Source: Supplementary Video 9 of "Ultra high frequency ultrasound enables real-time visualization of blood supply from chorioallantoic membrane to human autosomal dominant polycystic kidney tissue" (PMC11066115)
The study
The authors graft human polycystic kidney tissue onto the CAM, the vascularised extraembryonic membrane of fertilised chicken eggs, and use UHF ultrasound to study the tissue's blood supply.

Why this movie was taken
It belongs to a comparison of three transducers on CAM vessels (71, 46 and 22 MHz); this is the 71 MHz clip (UHF70 transducer, Vevo MD). The printed 50 MHz matches that probe's stated central frequency. The legend mentions the CAM and its vessels, not a graft. Single panel, greyscale B-mode, no contrast agent, Doppler or coloured overlay: brighter means stronger echo. The authors identify vessels by moving speckle, attributed to nucleated chicken erythrocytes. Depth runs downwards, marked in mm at right (about 0.7 to 7 mm); grey bar at left. The bottom counter runs to 366 acquired frames; the methods give clips of 6 s. No labels identify structures. Embryo age is not stated.

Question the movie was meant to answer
What can be seen of the CAM and its vessels at this frequency, for comparison with the other two transducers?

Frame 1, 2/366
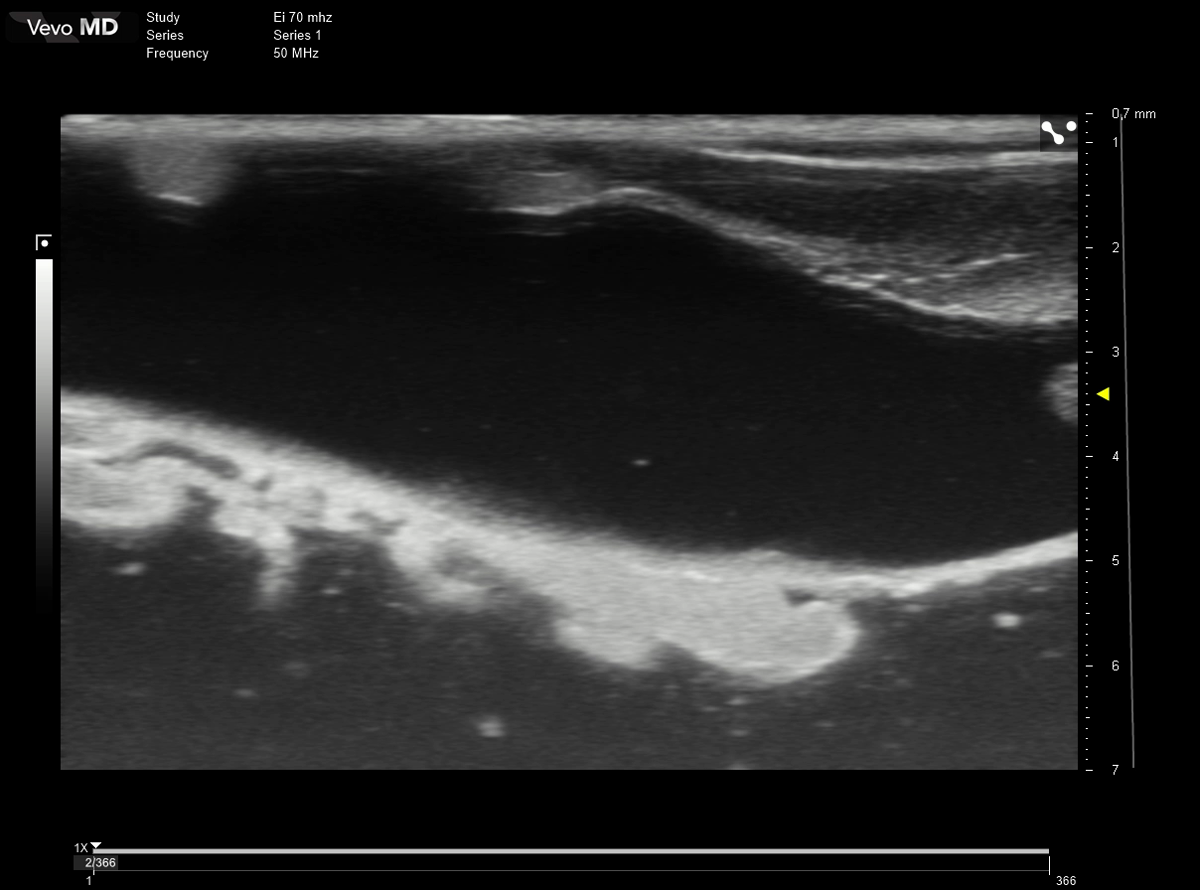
The chorioallantoic membrane (CAM) is the chick embryo's lung: fused chorion and allantois carrying a dense capillary bed just under the shell, fed by allantoic arteries and drained by veins, while the allantoic sac beneath stores urinary waste. The embryo's heart drives blood through it, and that perfusion is what a graft would tap. Chick erythrocytes keep their nuclei and, according to the authors, scatter enough ultrasound to reveal flow without contrast agent. The clip tests what this probe resolves.

Here the uppermost echogenic layers probably include the CAM. Two finely speckled bodies, up to about a millimetre wide, bulge from its underside and have bright lower borders, as expected of blood-filled vessels in section; a third sits at the edge near 3.4 mm. The nearly echo-free space below is fluid with few scatterers, most likely allantoic. A strongly scattering, lobed layer bounds it at about 3.5 to 6 mm, perhaps yolk sac wall whose folds project into fluid holding scattered particles, although its smooth, evenly speckled lobes could instead be large blood-filled vessels. Dark clefts run through it, possibly fluid between folds.

One frame cannot show flow, so every vessel identity awaits moving speckle.

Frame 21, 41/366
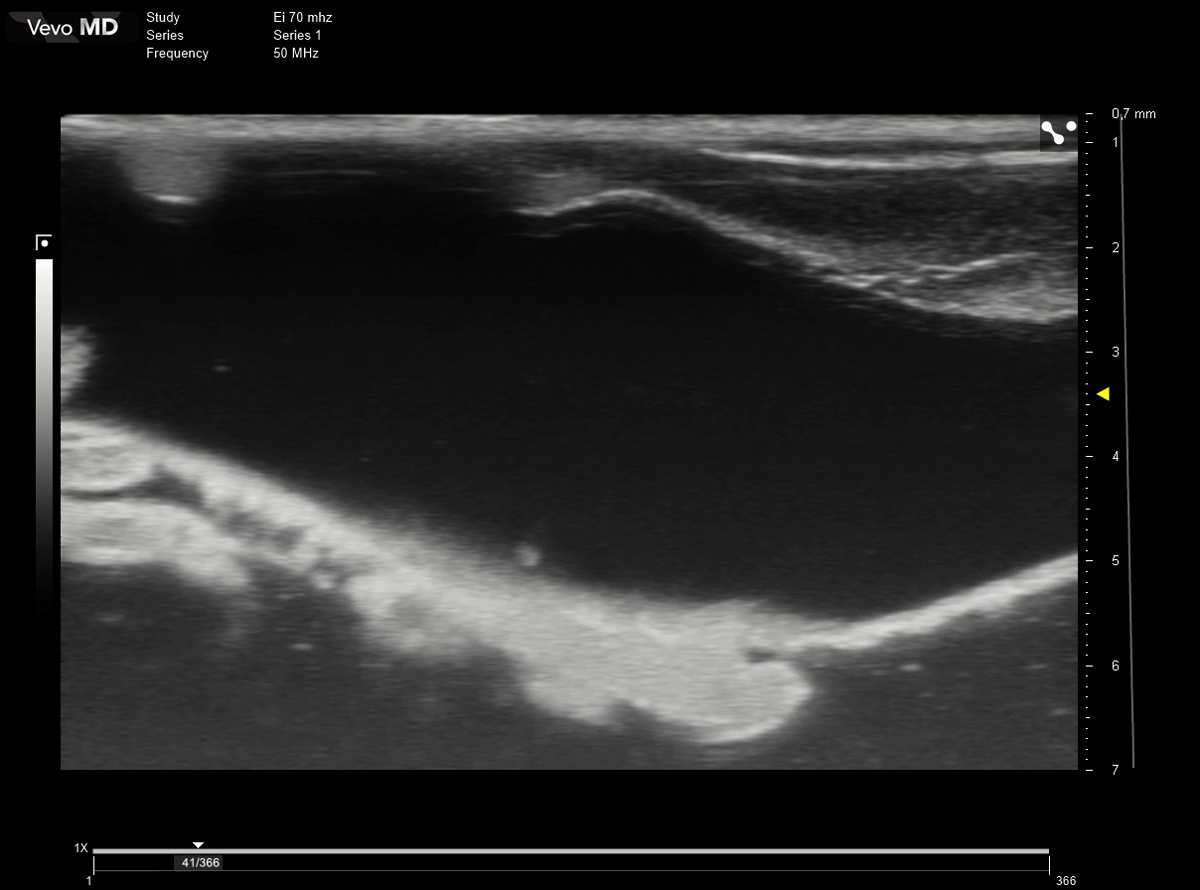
The embryo's deeper membranes are being carried away from the CAM, most likely by the embryo shifting or by contractions of the amnion's smooth muscle, which rock the embryo in ovo. Over roughly 0.6 s (if the clip lasts 6 s), the middle of the lobed layer sinks by 0.5 to 0.6 mm and slides sideways, while its two ends sink only about 0.2 mm, so the layer sags rather than dropping as a plate. It keeps its rounded end and notch, and particles beneath it initially travel with it. The CAM barely shifts, which argues against simple probe translation.

Blood is probably already flowing in the first CAM body. Its outline stays put, yet the strong echoes inside it are replaced between successive frames, about 0.03 s apart, while the tissue beside it keeps the same speckle pattern. Passing erythrocytes would do this; still tissue would not. The direction cannot be read.

Some change reflects movement through the imaging plane: clefts and projections reshape, the body at the far edge disappears, and another enters opposite at about 3 mm. The second CAM body also shows a smaller section, more likely slice shift than vasoconstriction. A small round scatterer appears just above the deep layer, perhaps debris or a fine vessel. Whether the deep lobes are folds or vessels remains open.

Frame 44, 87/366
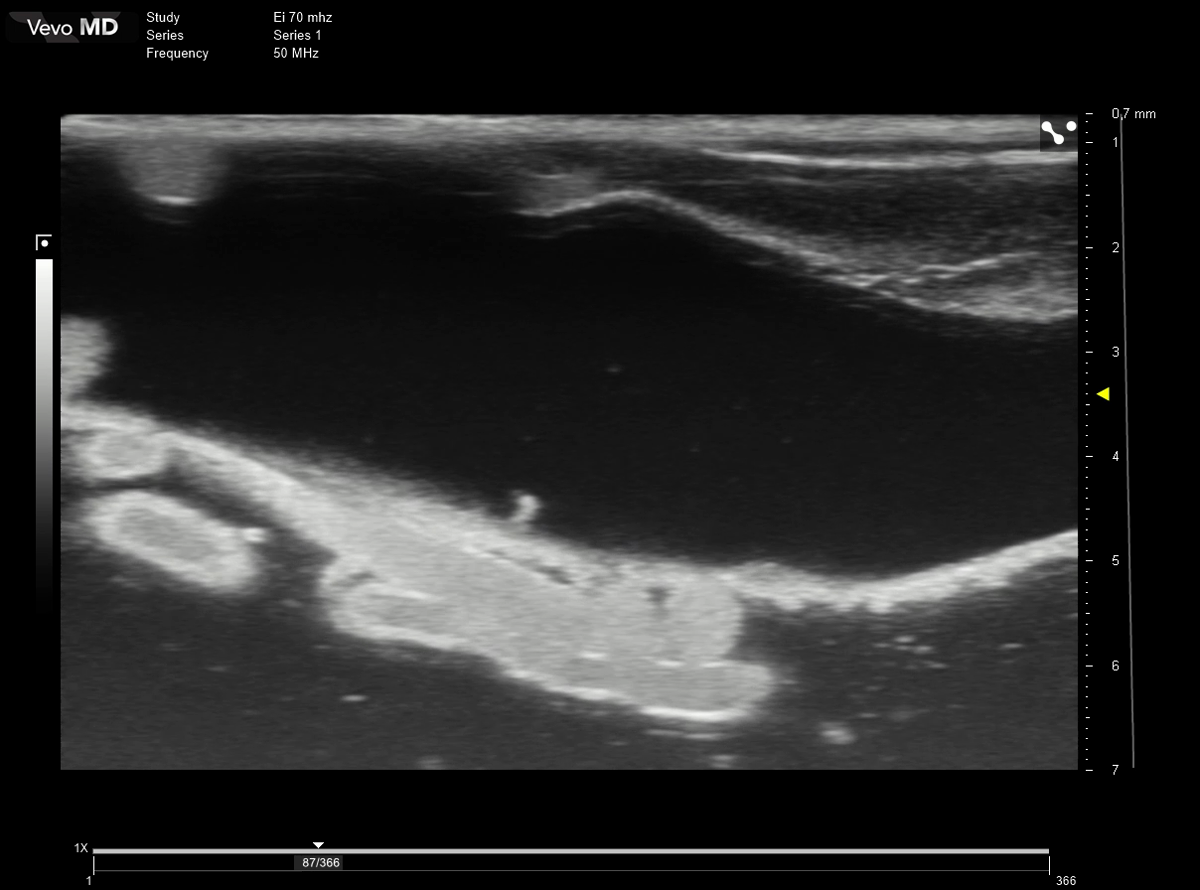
The sinking deep membranes reverse near clock 45 to 50 and are carried back toward the CAM, fast at first: the middle rises about 0.5 mm in some 0.3 s, then eases back slightly, ending 0.2 to 0.4 mm above its start. During the rise the far sheet briefly straightens, its outer end dipping about 0.4 mm around clock 60 and recovering within roughly 0.2 s, as a flexible membrane would when pushed unevenly. Embryo movement or amnion contraction fits; the whole sink-and-return lasts over a second, too slow to be one heartbeat. The CAM holds its depth and its bodies shift little.

The layer also rolls through the plane. Its cleft-ridden part gives way to a separate oval body about 1.5 mm long, with a bright rim and a duller, speckled core. The core's echoes travel with the oval, which favours a yolk sac fold, with lipid-rich endoderm around its core, over fast blood. The main mass behaves differently: along a sloping tract of even speckle inside it, echoes are replaced from frame to frame even after its bulk motion is allowed for, while its margins persist. That tract is probably a large blood-filled vessel.

The small scatterer I called possible debris opens into a short stalk, later hooked, that rides with the layer's surface, so it is probably attached tissue or a fine vessel.

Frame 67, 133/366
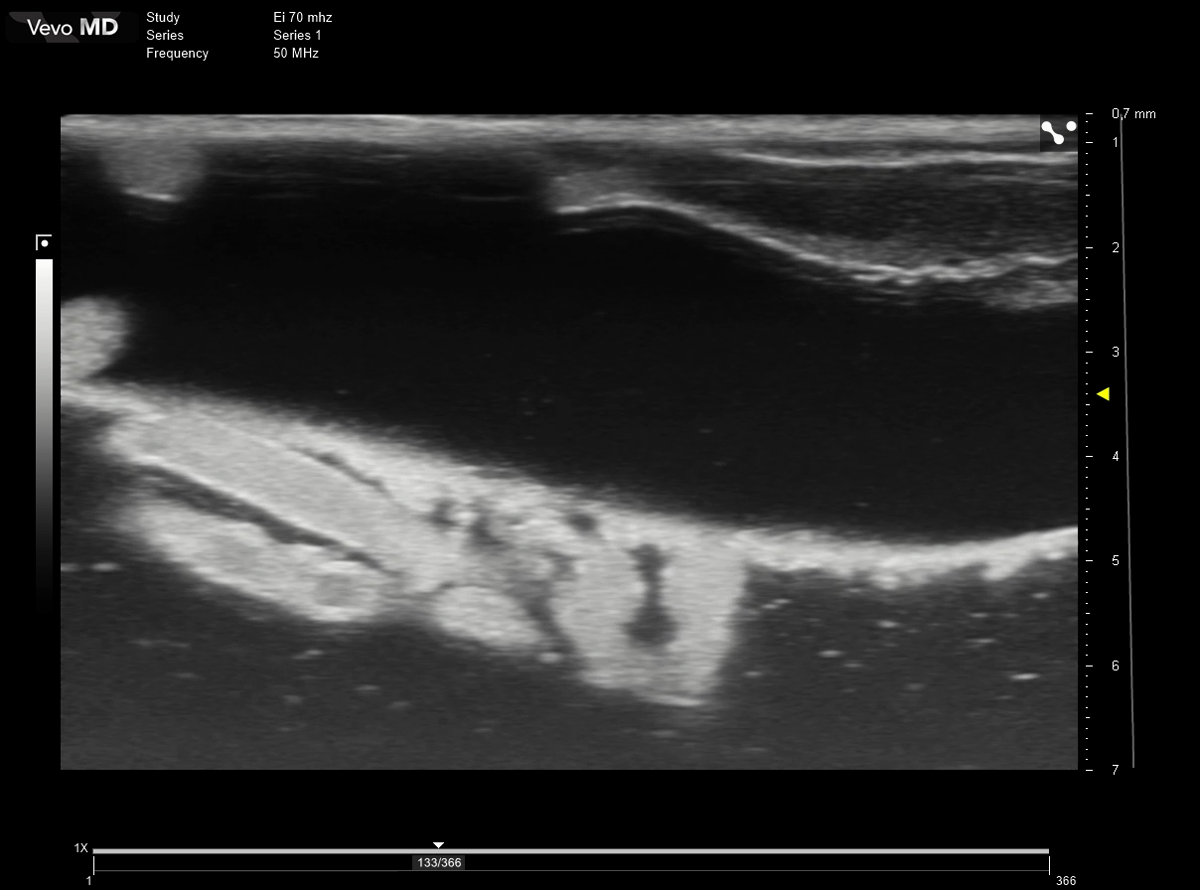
The deep membranes keep returning toward the CAM in steps, the mid-layer rising a further 0.4 to 0.5 mm over about 0.75 s while the far end of the thin sheet hardly moves. The edge body, riding on the opposite end, advances and draws back twice, with its furthest reach near clock 94 and 117, roughly 0.4 s apart; a heartbeat could tug it so, but two cycles are few.

Movement through the imaging plane reveals internal architecture. The sloping tract becomes a straight channel about half a millimetre wide between thin bright margins, and beyond it two columns, 0.6 to 0.7 mm wide, flank a cleft that deepens into a keyhole shape. Within the channel and both columns, echoes are replaced between frames faster than the surrounding tissue changes, so they are probably blood-filled vessels, perhaps limbs of one loop, with the cleft as the space between them. Vitelline vessels running in the yolk sac wall would fit. The lower lobes look more like folds. The hooked stalk vanishes and lobes are replaced, so slice change must contribute.

The CAM now shifts too: its two bodies each move about 0.15 mm apart and the sheet beside the second rises. Diverging vessels cut at a new level, or a shared disturbance of egg or probe, would do this.

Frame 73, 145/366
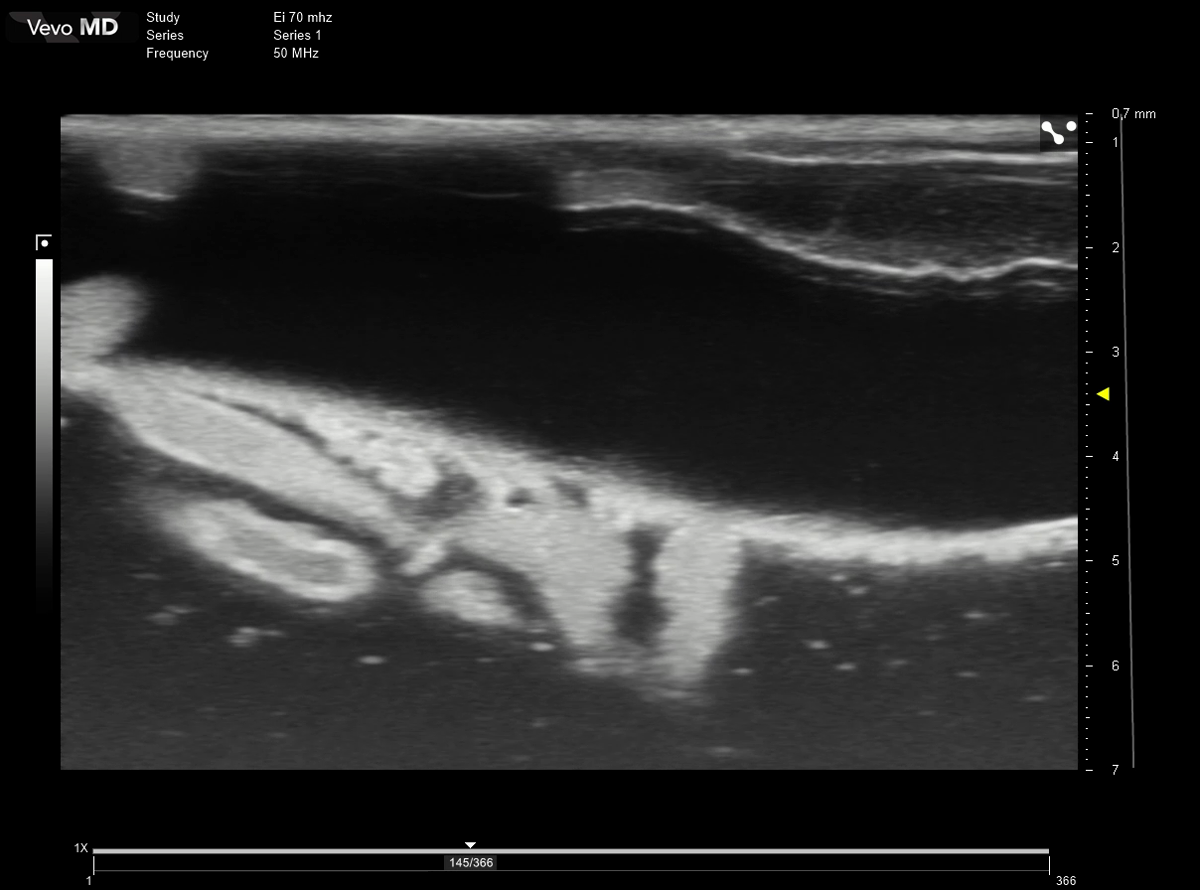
The deep membranes rise faster toward the CAM, but unevenly: in about 0.2 s the end beside the edge body lifts roughly 0.3 mm while the thin far sheet lifts only about 0.1 mm. The layer is tilting or flexing, as if pushed or pulled from one side by the embryo or amnion. The CAM's depth hardly changes, so whole-probe movement explains this poorly. The edge body rises with the layer and appears joined to it, so it probably belongs to the deep membranes. It also reaches furthest again near clock 142, about 0.4 s after its last advance, which strengthens the case for a rhythm.

The layer seems to contain both vessels and folds. Clefts deepen around two lower lobes, a short process emerges between them, and the keyhole cleft lengthens between the two columns I read as vessel limbs. In the larger lower lobe, a small round core near the tip gives way to an elongated core inside a brighter rim. That fits a connective-tissue or vascular core running along a yolk sac fold, cut more lengthwise as the plane changes, with endoderm around it. Flow in this particular core remains unproven.

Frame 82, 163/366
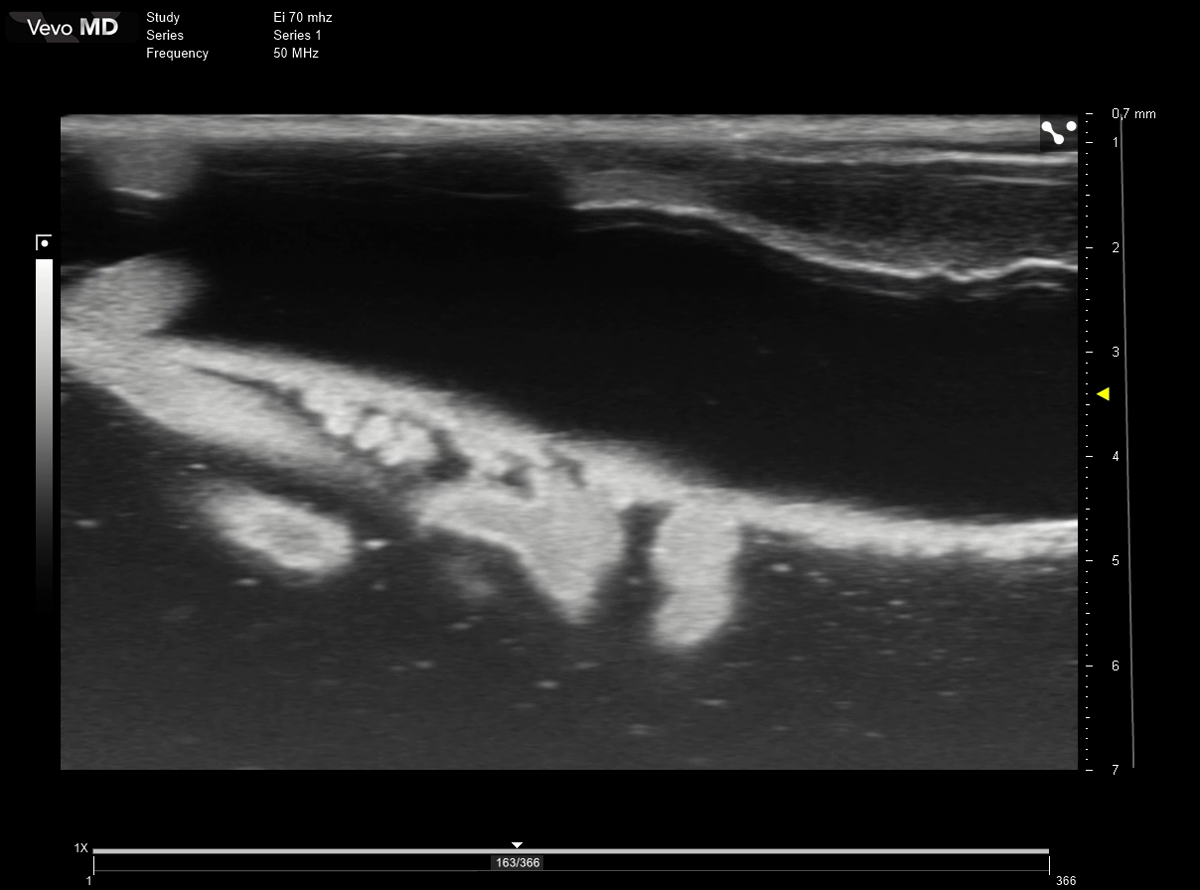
The deep membranes keep tilting toward the CAM, still probably pushed by the embryo or amnion: over about 0.3 s the end bearing the edge body rises roughly 0.2 to 0.3 mm, while the far end of the thin sheet dips by about 0.1 mm and returns. The CAM holds its depth, with only a slight sideways shift of its second body.

Tissue also slides out of the imaging plane. The larger lower lobe shortens at both ends but keeps its rim and core, its smaller neighbour fades to a haze and the short process disappears. This is too fast for remodelling. As the tissue bridging the keyhole cleft fades, the cleft opens into the particle-bearing fluid, leaving two separate projections. Their echoes keep being replaced between frames, so they are more likely two limbs of a vessel looping out of the slice than simple folds. Within the upper cleft, the tissue resolves into a row of rounded lobules 0.2 to 0.3 mm wide, perhaps small secondary folds, though vessels in section remain possible.

The edge body advances by about 0.4 mm, which brings more of it into view. Its even speckle is also replaced from frame to frame rather than simply moving with its outline, so it probably carries flowing blood.

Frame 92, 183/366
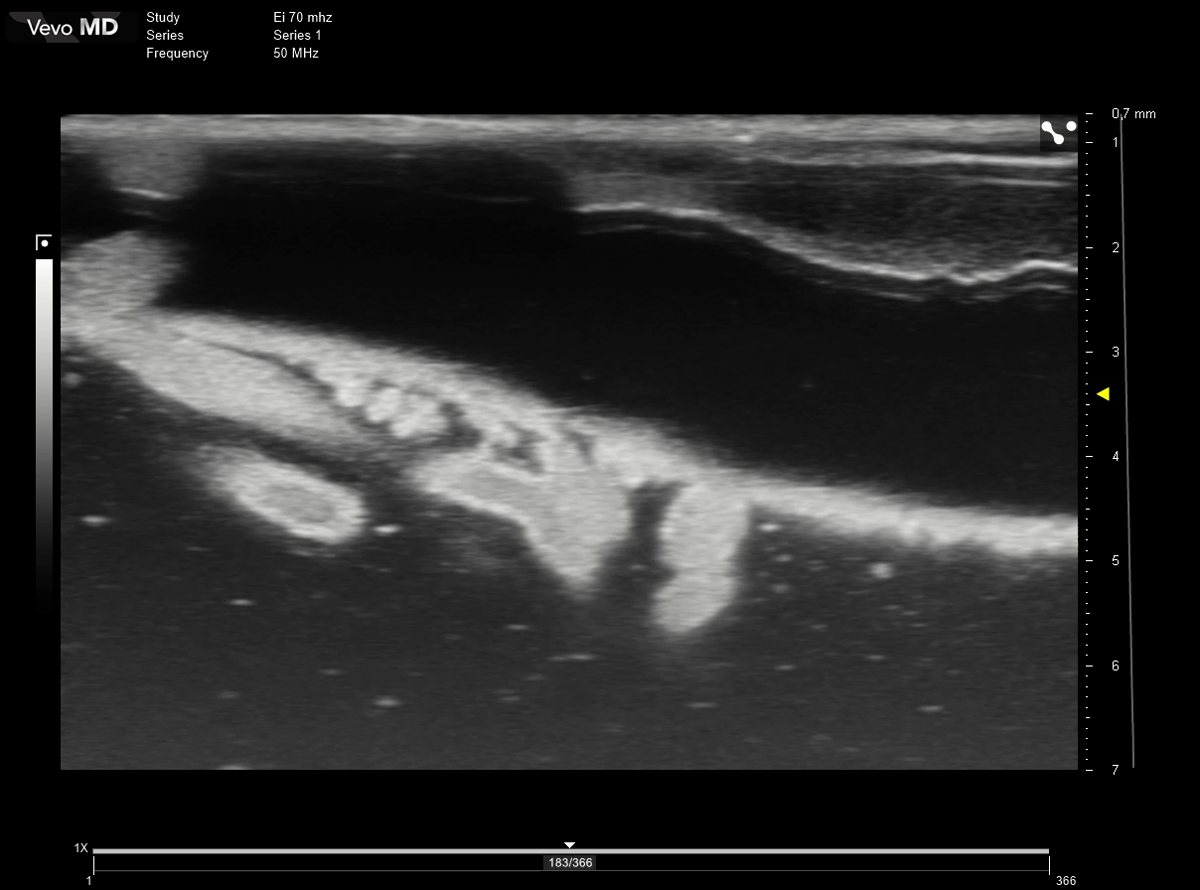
The edge body makes its largest stroke yet, and the deep membranes swing with it. From its furthest reach near clock 166 it draws back about 0.6 mm in 0.13 s, then advances again. Over the same 0.3 s the lobes pass through the imaging plane and back: halfway through, the larger lower lobe lengthens, its smaller neighbour and the short process reappear, and tissue again bridges the keyhole cleft; by the end this has largely reversed. The tissue is therefore intact and mobile, not remodelling. The two flanking projections join just outside the current slice, as expected of one looped vessel.

The edge body's furthest reaches now fall near clock 94, 117, 142 and 166, about 0.4 s apart, or some 2.5 per second. A heartbeat is the likeliest pacemaker. Chick embryos average about 150 beats per minute on day 4 and 206 to 231 in the second half of incubation (PMC6891743), and eggs whose CAM cools below 34 °C fall under 160 (PMC10188421), so 150 per minute suits a young or cooled embryo. No heart is visible here to confirm it.

The slower rise continues beneath this rhythm: the edge-body end gains about 0.25 mm, the far sheet much less. The CAM bodies barely change, which argues against probe jitter.

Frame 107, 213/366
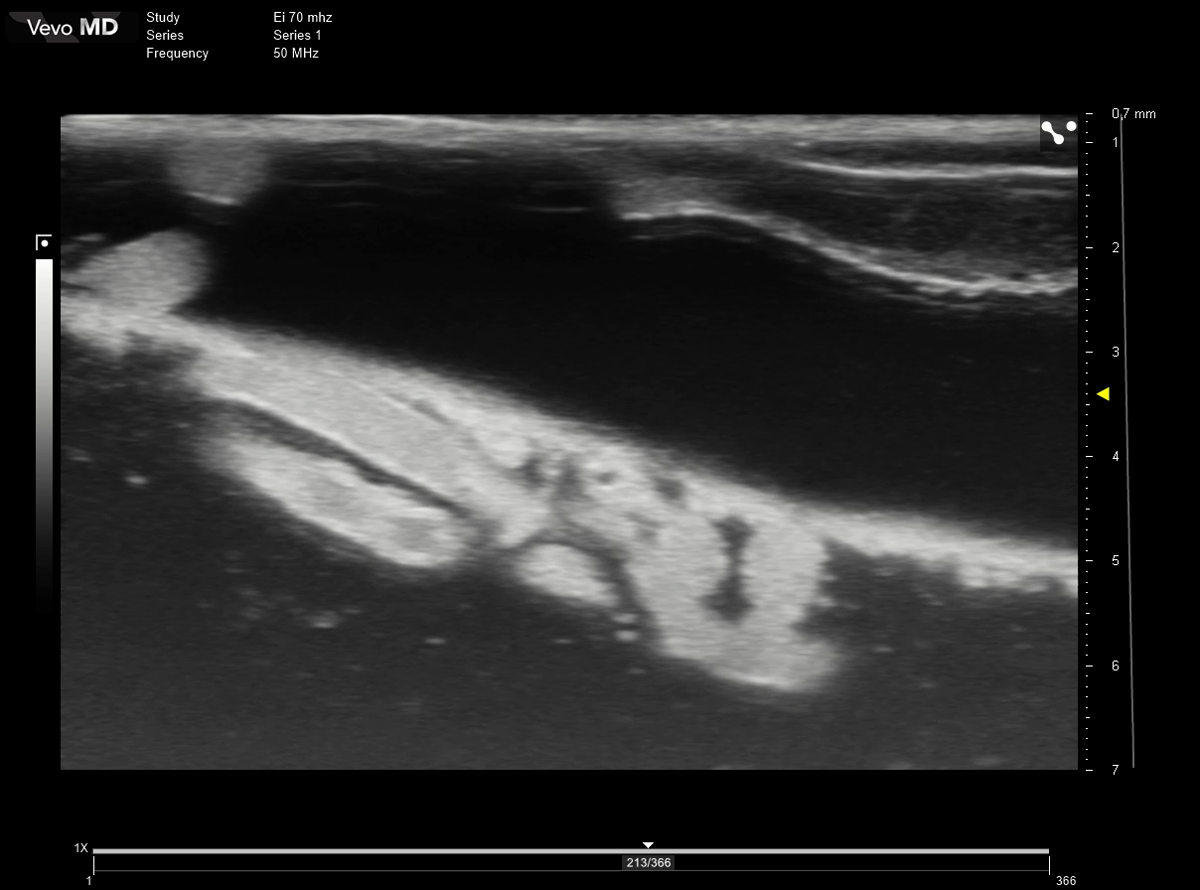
The deep membranes reverse direction: their far sheet rises 0.3 to 0.4 mm until about clock 197, then sinks nearly 0.6 mm in roughly a quarter of a second, while the edge-body end changes depth by only about 0.1 to 0.2 mm. Embryo movement or amnion contraction could drive this tilt. But the CAM bodies also slide sideways in the same direction as the deep lobes, the first by about 0.6 mm and the second by 0.4 mm, so some shared movement of egg or probe now contributes, weakening my earlier argument against it.

The edge body still reaches furthest near clock 190 and again near 211, so the 2.5-per-second rhythm runs on through the disturbance, as a heartbeat should.

During the sinking phase, the flanking projections join at their tips around an enclosed cleft, as predicted for one looped structure cut at another level; their flow-like speckle makes a vessel loop likely. The lobule row gives way to smoother tissue, the lower lobe appears longer, and its smaller neighbour returns. This again fits connected vessels and folds crossing the slice, not growth or fusion. Small dark spaces among the folds are probably fluid-filled clefts, since the probable blood here returns bright echoes.

